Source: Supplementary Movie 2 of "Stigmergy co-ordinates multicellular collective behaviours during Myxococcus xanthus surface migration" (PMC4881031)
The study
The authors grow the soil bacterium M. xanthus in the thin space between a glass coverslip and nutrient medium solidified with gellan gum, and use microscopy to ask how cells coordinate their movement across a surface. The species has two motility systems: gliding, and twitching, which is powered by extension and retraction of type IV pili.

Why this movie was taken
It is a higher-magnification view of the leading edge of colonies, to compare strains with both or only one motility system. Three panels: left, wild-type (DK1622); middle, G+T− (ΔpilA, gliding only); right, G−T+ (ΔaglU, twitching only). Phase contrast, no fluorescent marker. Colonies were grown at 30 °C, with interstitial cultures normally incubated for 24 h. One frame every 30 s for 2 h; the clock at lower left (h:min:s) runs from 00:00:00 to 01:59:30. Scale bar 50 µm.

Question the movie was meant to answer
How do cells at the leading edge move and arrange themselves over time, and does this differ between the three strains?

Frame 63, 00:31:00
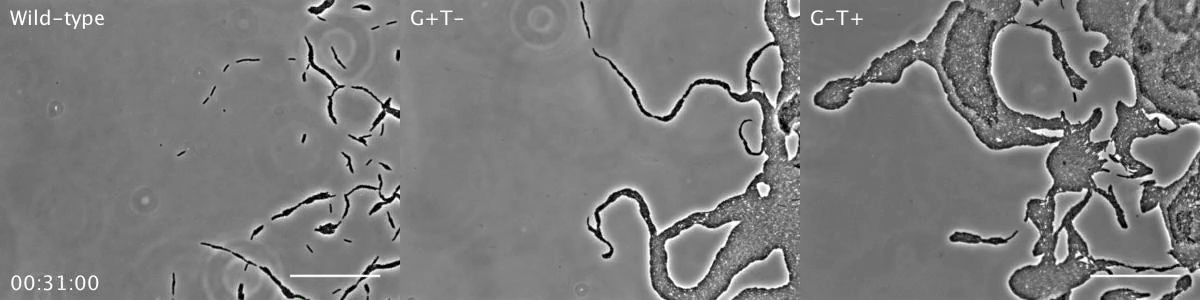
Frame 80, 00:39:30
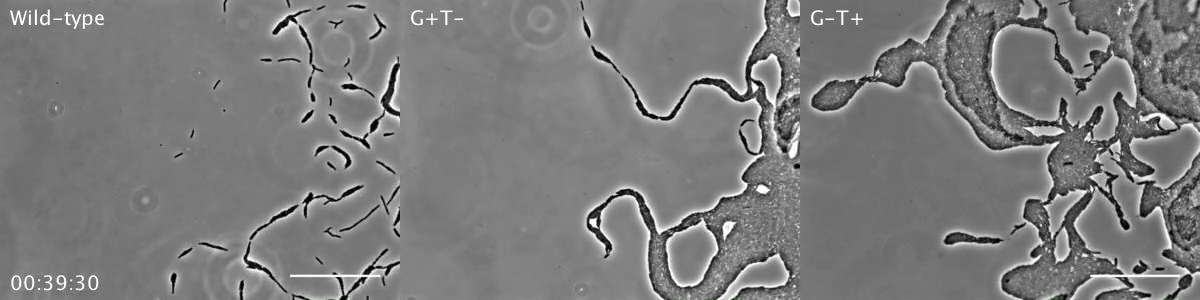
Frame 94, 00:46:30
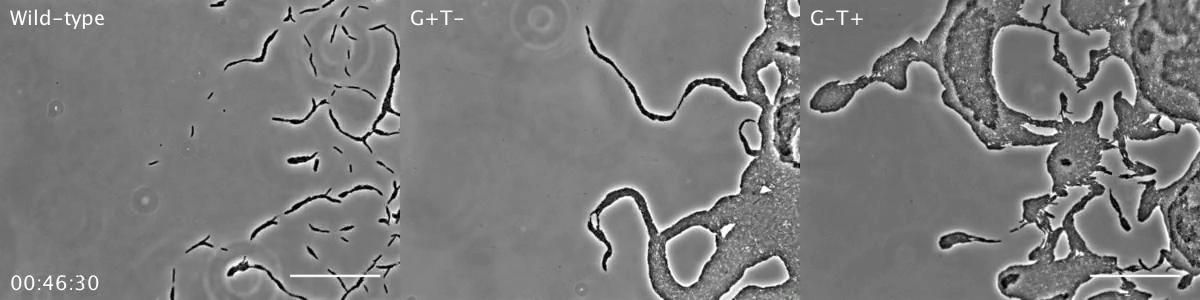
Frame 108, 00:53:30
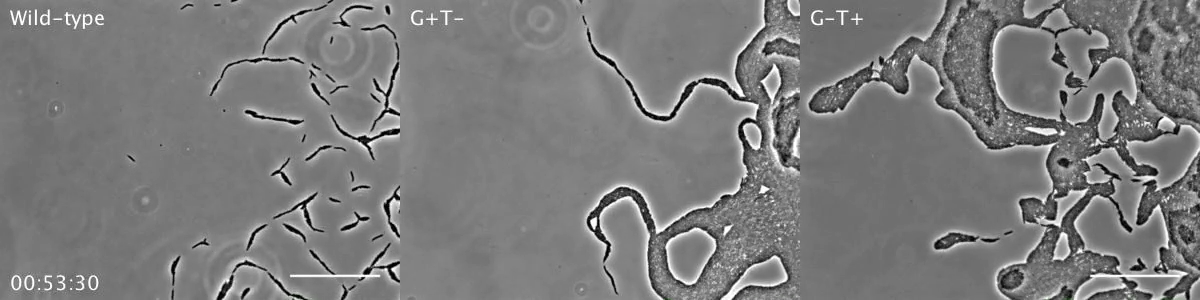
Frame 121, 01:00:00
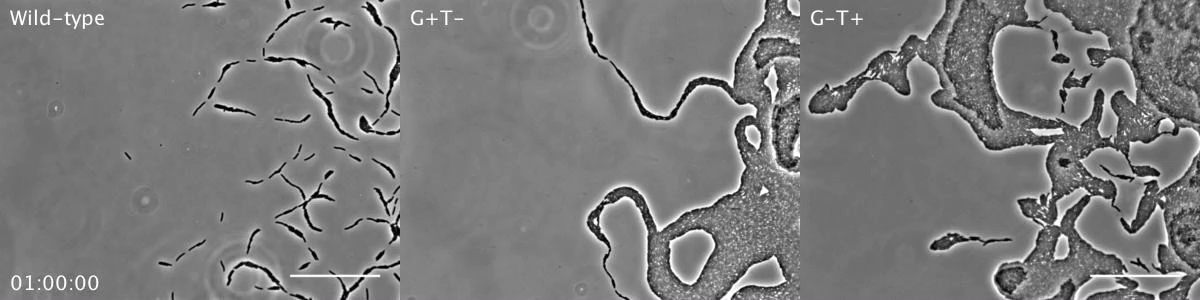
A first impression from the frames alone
One scout's excursion may mark where an edge strand forms up to an hour later. Seen: the farthest cell travels out along a gently curved line to about 00:57:30, then backs up along it. Small groups reach the same ground by about 01:19:00 and form a curved chain there by 01:24:30. By 01:54:00-01:59:30 the end of the thick strand hooks along what looks like the same curve. The notes describe these events separately. Known: M. xanthus deposits slime and cells tend to follow it. Inference: even a few passes may leave a mark that recruits followers for tens of minutes, although the chain broke up around 01:25:30 in between. The overlap is judged by eye from contact sheets, and no trail is visible here.

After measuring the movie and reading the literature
Lone scout's path later becomes a strand
One Myxococcus cell crossed empty ground, and after parts of its path had stood empty for up to about 28 minutes other cells retraced it closely and built a thick strand on it; this was seen for one scout in one colony.

What could not be shown comes first: that the scout itself made the cue, and what the cue is. This is one scout in one colony.

At the wild-type edge a lone cell goes out over ground no other cell has touched in the movie. It begins as one of a pair, leads from about frame 50, and reverses at frame 117 (00:58:00). It retraces only the outer end of its curve and then leaves on a second route. The first reader missed this fork.

Both routes are used again. Followers fill the outward curve from frame 133, break up and regroup, and by frames 229-240 a thick hooked strand covers 94-100% of it, typically about one pixel (0.5 um) from the scout's line. None of 2,000 displaced copies in each window matches the outward route. Up to frame 172, 17 of 18 sightings of other cells here lie on the two routes; afterwards 47 of 80 do, so cells also open other paths.

Outer stretches were empty for about 25-28 min before followers came, with no cell within 10 um for much of that time; near the tip the gap was 12-20 min. Contact cannot be the sole guide; a cue on the substrate is the natural inference. The claimed 'hour' includes repeated re-use.

Two measurements limit the claim. Elsewhere in this panel, pioneers' ground is favoured in 20 of 24 tiles at gaps of 5 min or more, but in only 7 of 15 at 25 min or more, which is no evidence of a general memory that long. In Movie 3 cells clearly prefer trails, but those trails were already dark before the first cell I saw. It therefore repeats following, not laying. The scout, too, may have followed a faint older trail. A dark one would probably have been noticed, since brightness on the path is flat before and after it passed while a similar measure finds Movie 3's trails.

The source paper already makes the main point. It reports trail following and identical paths, and proposes that leading cells lay matrix that traffic thickens. Supp. Fig. 2A projects this panel and shows the hook and fork; Supp. Figs 4 and 5 and Fig. 4 show cells on lipid-rich trails. Its 41 nm single-cell furrows favour matrix over groove at first passage. Models and a review treat trail following as established. What is added is a timed, controlled history of a single path: a clean example of known behaviour. Many stained single-pass trails would be needed to measure how long the cue lasts.

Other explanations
(1) A faint trail older than the movie, which the scout followed too: about 0.2-0.25. For: in Movie 3 trails were dark before the first cell seen, and weak lipid trails need not look dark. Against: no cell touched the outer route earlier in the movie, and a trail with Movie 3 contrast would have stood out (-0.25 before, control sd 0.8, against -14.5), allowing that Movie 3 has higher magnification.
(2) Direct contact or pilus pulling along a chain: about 0.05 as sole cause. Against: no cell within 10 um of much of the path for long spells; may help once a chain forms and near the tip, where gaps are short.
(3) Coincidence from crowding: below 0.02. Against: control curves and 64 of 98 sightings on 13.7% of the area.
(4) Drift, repeated frames or eye error: below 0.01.
(5) Groove alone rather than matrix: not separable here. The paper gives 41 nm for single-pioneer furrows against a 650 nm cell, which makes it less likely at first passage.

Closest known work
Nearest: PMC4881031 (the source, opened): same behaviour, same explanation, and this very hook in Supp. Fig. 2A. Left as new: the timed history of one path (scout, then empty for up to about 28 min, then followers, then strand) with control curves, n=1.
PMC4550276 (passages opened): simulation with slime trails as orientation memory; states that cells follow their own trails after reversal and those of others; the decay is assumed.
PMC2230681 (passages opened): swarming model; slime ageing time varied from 10 to 200 min with little effect on cell flux; not an observed delay.
PMC3721248 (passages opened): slime and outer-membrane material in trails of single gliding cells; trail following called long known, citing Burchard 1982; no delay in the passages read.
PMC4880591 (passages opened): review; trails of single cells are followed and promote dense aligned regions.
PMC4306409 and PMC5253354: search results only, not opened.

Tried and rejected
Seeing the trail on the scout's path: nothing before or after. The first positive control failed for lack of cell-free frames; a point-based version then found Movie 3's trails (-14.5), so absence of a strong trail here is informative but a faint one is not excluded.
Movie 3 as proof that a pioneer lays the cue: rejected, the trails were dark beforehand (n=5).
General memory of 25 min or more outside the scout area: not supported, 7 of 15 tiles, difference 0.06 (-0.16 to 0.35); at 20 min or more 0.11 (-0.04 to 0.34).
Strain comparison in Movie 2: G+T- 0.44 on 16 points at 5 min, and 0.14 on 7 points at 15 min, below flanks at 4 and 6 px (0.38, 0.36); G-T+ 0.80 versus 0.80-0.83 on 20 points, no preference.
'Backs up along it' holds only for the outer end. Checks returned no output and were rerun in faster form.

